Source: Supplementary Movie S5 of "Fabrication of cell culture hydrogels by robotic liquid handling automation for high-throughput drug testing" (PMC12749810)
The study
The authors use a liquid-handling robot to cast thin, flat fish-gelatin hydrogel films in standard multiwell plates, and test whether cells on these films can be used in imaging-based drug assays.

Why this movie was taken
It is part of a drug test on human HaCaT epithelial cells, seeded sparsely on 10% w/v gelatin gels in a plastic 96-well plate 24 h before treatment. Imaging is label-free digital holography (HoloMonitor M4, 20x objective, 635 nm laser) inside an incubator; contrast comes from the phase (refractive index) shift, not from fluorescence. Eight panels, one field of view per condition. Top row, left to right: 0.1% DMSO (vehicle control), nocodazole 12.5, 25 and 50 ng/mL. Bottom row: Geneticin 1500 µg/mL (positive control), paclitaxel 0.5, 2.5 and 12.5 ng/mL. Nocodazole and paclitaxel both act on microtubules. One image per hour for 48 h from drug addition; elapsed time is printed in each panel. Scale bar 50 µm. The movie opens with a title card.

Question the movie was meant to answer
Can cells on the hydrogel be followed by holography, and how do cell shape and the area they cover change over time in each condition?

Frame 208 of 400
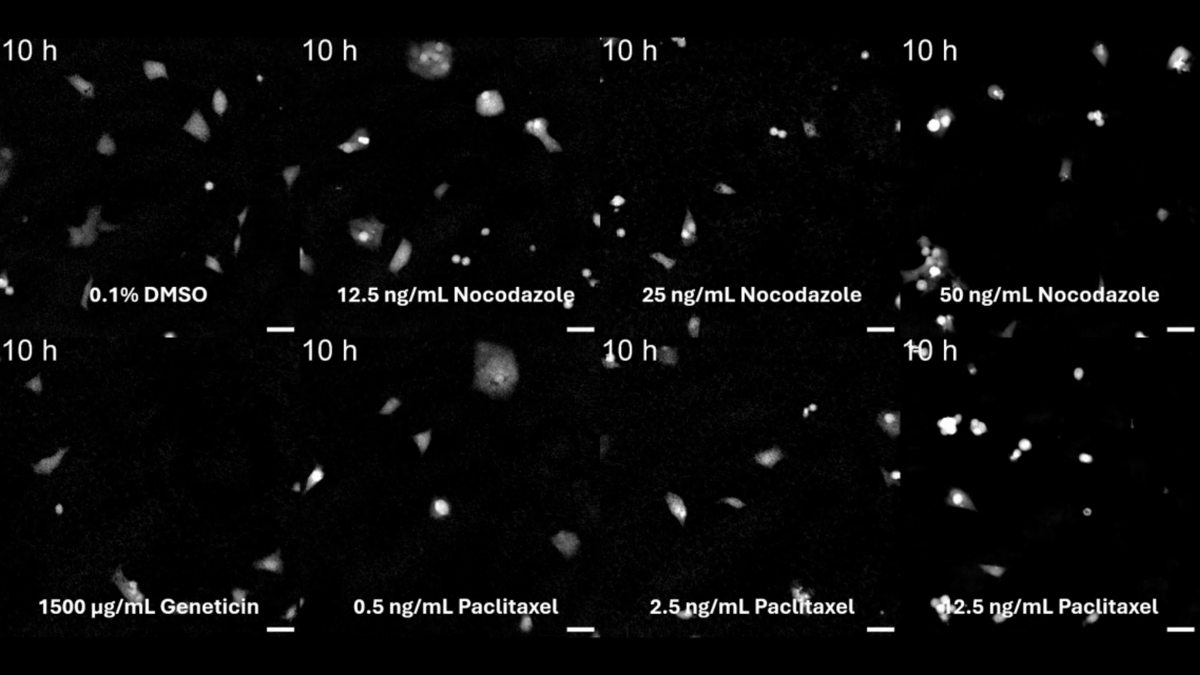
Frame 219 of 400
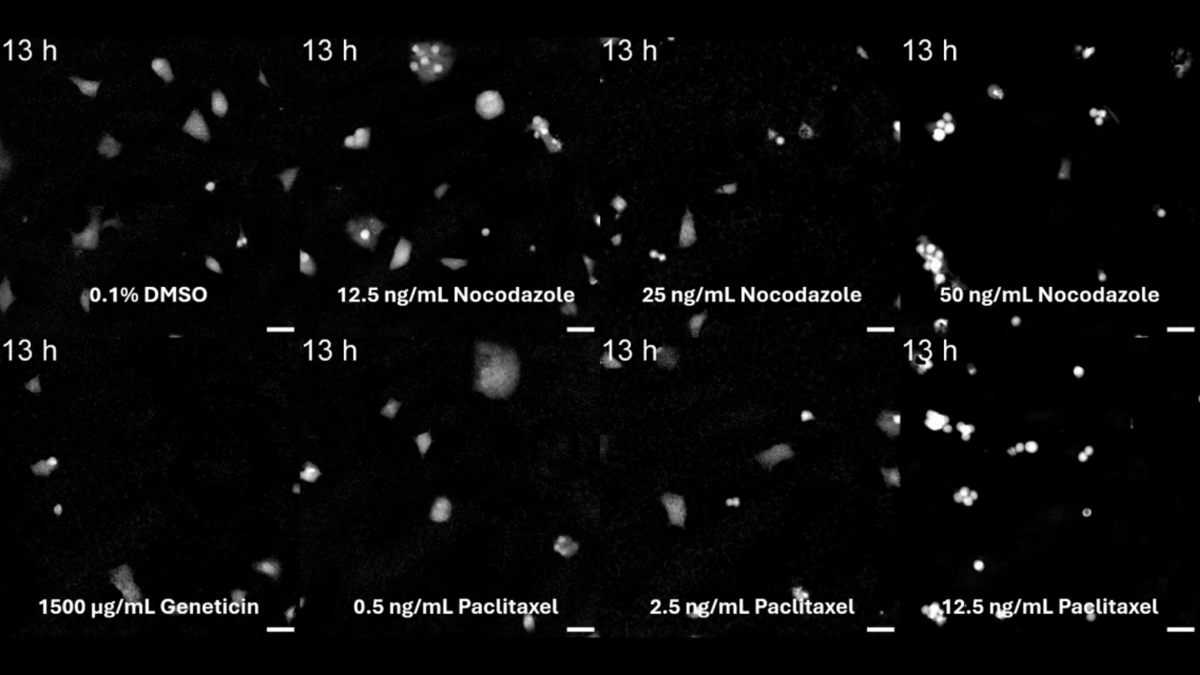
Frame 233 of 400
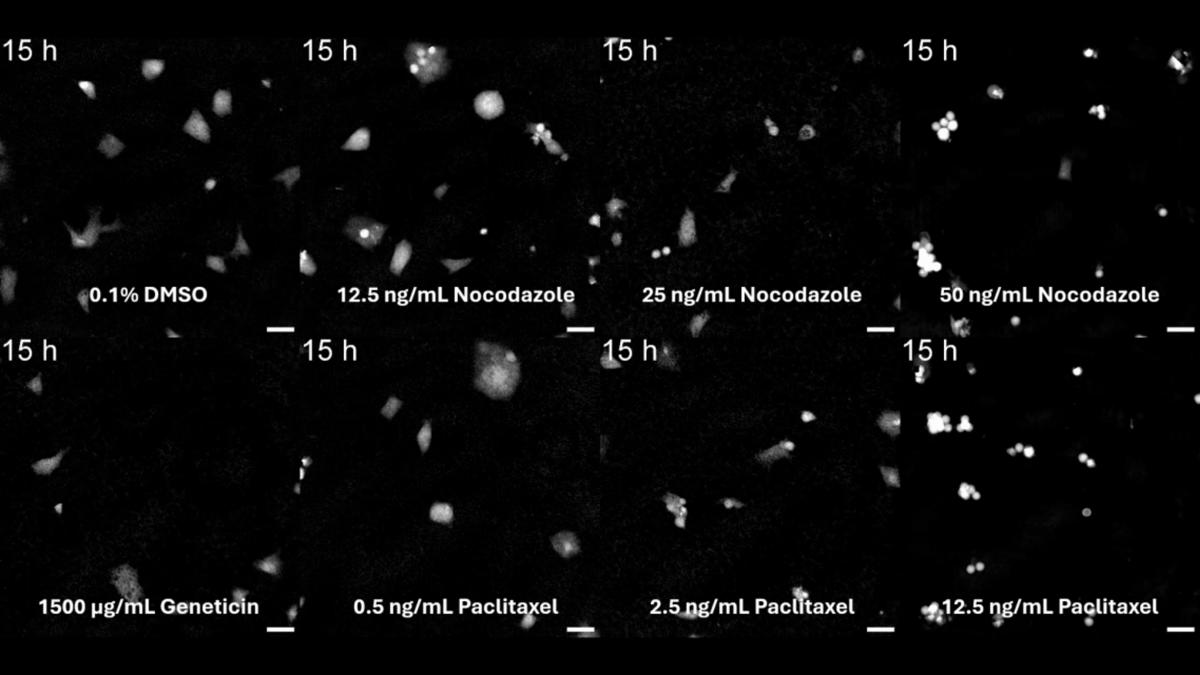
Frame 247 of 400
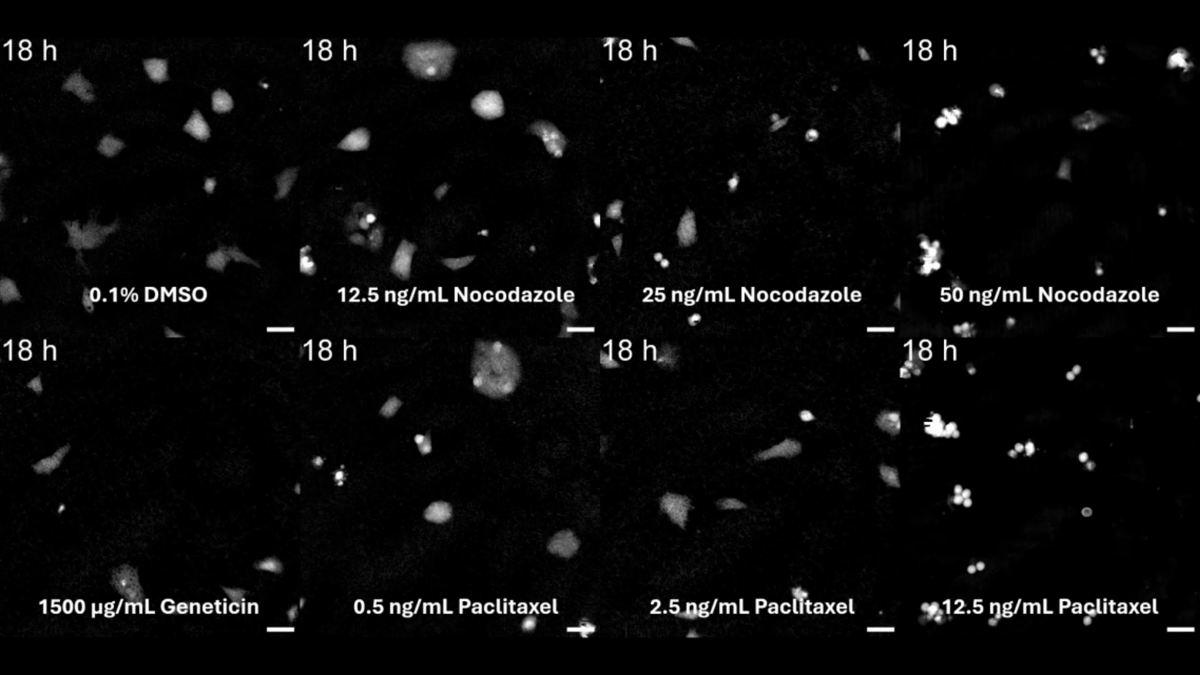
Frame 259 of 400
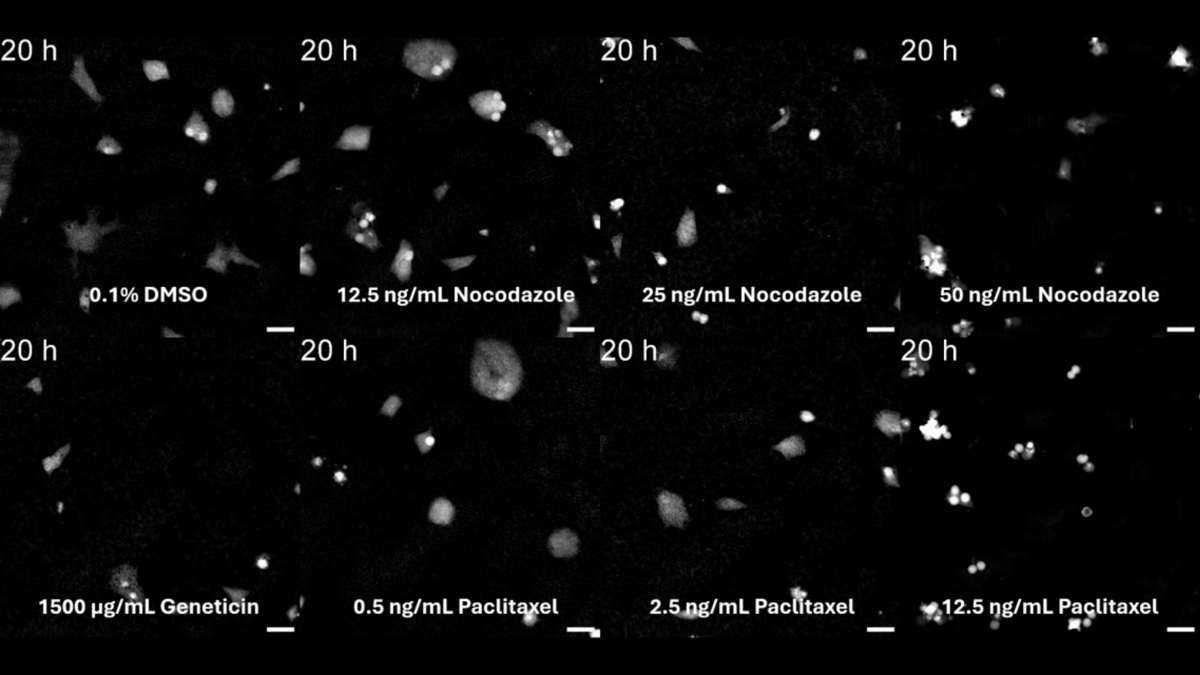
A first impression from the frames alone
A flat cell rounds, becomes two bodies for hours, then one body, then a ragged spread cell carrying a thick body. Seen: a keratinocyte flat from 0 to 10 h is one thick round body at 12 h and two bodies from 13 to 19 h, with a narrow gap at 15 h. It looks like one tapered body at 20 h, a pair again at 21 h, and a flat, pointed cell bearing one thick body by 23 h. That body stays until about 32 h, after which the cell is thin and ragged with low-phase holes. DMSO pairs often flatten within about an hour. Inference: division may have been nearly completed, with the two halves then either re-merging (late cytokinesis failure) or taking different fates, one spreading while the other stays round on top and is lost or engulfed. Contraction of two cells that were already present is the simpler alternative. The notes did not trace this cell as one sequence.

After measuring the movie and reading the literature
One drugged cell stays two-bodied for hours
In one skin cell given a microtubule drug, the rounded cell became two equal round bodies for about seven hours; one then flattened while the other stayed a ball on it for about 12 more hours before collapsing into the same flat shape, without a measurable lasting loss of material.

Nuclei, membrane and cell death cannot be seen here, so division, re-merging and drug causation are untested. What can be tested is shape and summed phase signal each hour.

Nocodazole at 25 ng/mL (about 83 nM) weakens microtubules, so a cell may arrest in division or divide badly. The focal cell is flat until 10 h while its signal grows from 13.0k to 22.4k. It is one round body at 12 h and two at 13-19 h. The two are equal, 46-54% at 7 of 7 hours, and sum to about the earlier total. A newcomer is therefore unlikely, and two pre-existing cells are possible but disfavoured.

One step was misread. At 20 h the bodies do not merge: one dims and spreads while the other stays a ball, and this continues at 21-22 h. The ball stays until 32 h, then breaks into lumps. Total signal dips at 33 h (20.1k) and then reads 23.6-26.9k, at three thresholds. So the ball was probably not shed, although clipping before 33 h weakens this. In the plastic movie, a pair whose half broke up fell from 19.1k to 9.0k, so the method can detect loss.

The count limits the claim. In this field 3 of 6 lone cells that rounded for hours are two-bodied; 3 of 6 stay single, and for similar times. One of the three pairs returned to a single compact cell with its mass kept. This supports arrest followed by slippage as a strong rival. Pairs lasting at least 4 h were 0 of 5 in the DMSO field and 4 of 10 in the 25 ng/mL field, but this is one field each and includes colony bodies. The full sequence was seen once, and on plastic only its first half repeated.

I favour abnormal division into equal halves with late, unequal respreading (about 55%) over two-lobed arrest and slippage (about 30%). Whether the end is one binucleate cell or two overlapping sisters cannot be told.

The source paper plots confluency, M-phase counts and nuclear fragmentation. S8a-ii is a 48 h still of what looks like this field; the sequence is not described. Abnormal HaCaT division at intermediate nocodazole doses is known (PMC9520339), and regression after 4-16 h in cytokinesis is reported with chrysotile (PMC4891019). What remains new is a mass record of one such cell.

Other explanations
1. Mitotic arrest in a two-lobed shape, then slippage to one cell (about 30%). For: similar rounding times in paired and single-bodied neighbours; upper-right goes two to one with mass kept (1 of 3 pairs); expected drug effect. Against: in the focal cell the lobes are equal at 7 of 7 hours with deep gaps at 15 and 17 h, and they spread separately.

2. Two cells already present that contracted (about 10%). For: two weak intensity peaks at 0 and 10 h. Against: one compact body at 12 h; 13.0k at 0 h would be two cells of 6.5k, below the 10th percentile of isolated objects (7.5k). Objects may be colonies, so not excluded.

3. A second cell arrived (under 5%): no mass jump at 12-32 h.

4. The ball was shed or lost at 33 h: disfavoured by mass, with clipping as a caveat. Death of one half followed by engulfment keeps mass and fits the lumpy break-up; not excluded and compatible with the main explanation.

5. Display or focus artefact: unlikely for a sequence over many consecutive hours, but clipping and one-hour dropouts occur.

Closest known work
PMC4891019 (opened), nearest for the sequence: chrysotile-treated RPE-1 and LC-HK2 cells; about 20% of mitotic cells regress to one multinucleate cell after 4-16 h in cytokinesis, in some cases after the bridge seems resolved. Same: sequence and timescale. Differs: agent, cell type, and midbody or multinucleate state was seen.

PMC9520339 (opened), nearest for system: HaCaT among lines time-lapsed in 1-1000 nM nocodazole. Between T1 (10-30 nM) and T2 many cells divide abnormally or arrest; abnormal division includes death of one or both daughters; above T2 HaCaT mostly die in mitosis. 25 ng/mL is about 83 nM (my conversion); the HaCaT T2 value was not seen. Differs: no hourly mass, and no long round pairs or re-merging in passages read.

PMC3841192 (opened): furrow regression within minutes after katanin loss. PMC2834648 (opened): slippage under a microtubule disruptor, no paired stage in passages read. PMC3004957 (opened): binucleate or polyploid keratinocytes after mitosis block; static.

Left as new: only an hourly label-free mass record of one such HaCaT cell on gelatin, with equal halves and unequal respreading times.

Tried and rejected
1. First pair detector counted printed time labels; rerun with labels masked.
2. First tracker merged the focal cell with its neighbour after 36 h (110k); replaced by a marker-based split.
3. DMSO pair at 6 h as mass calibrator: total jumps 19.7k to 27.1k at 5 h with two peaks, probably a second cell.
4. Thick patch and three-body shapes in 12.5 and 50 ng/mL as single-cell repeats: may be colony cells rounding in turn.
5. Two-body watershed at 29-33 h: second peak lay in the neighbour.
6. S6 pair at x 614, y 93 (11 h in the detector): several bodies and blocky display corruption at 16-21 h.
7. S6 12.5 ng/mL detection at x 403, y 98: a ring-textured single cell, false pair.
8. My first 75% for abnormal division: lowered to 55% after counting single-bodied neighbours with similar rounding times.

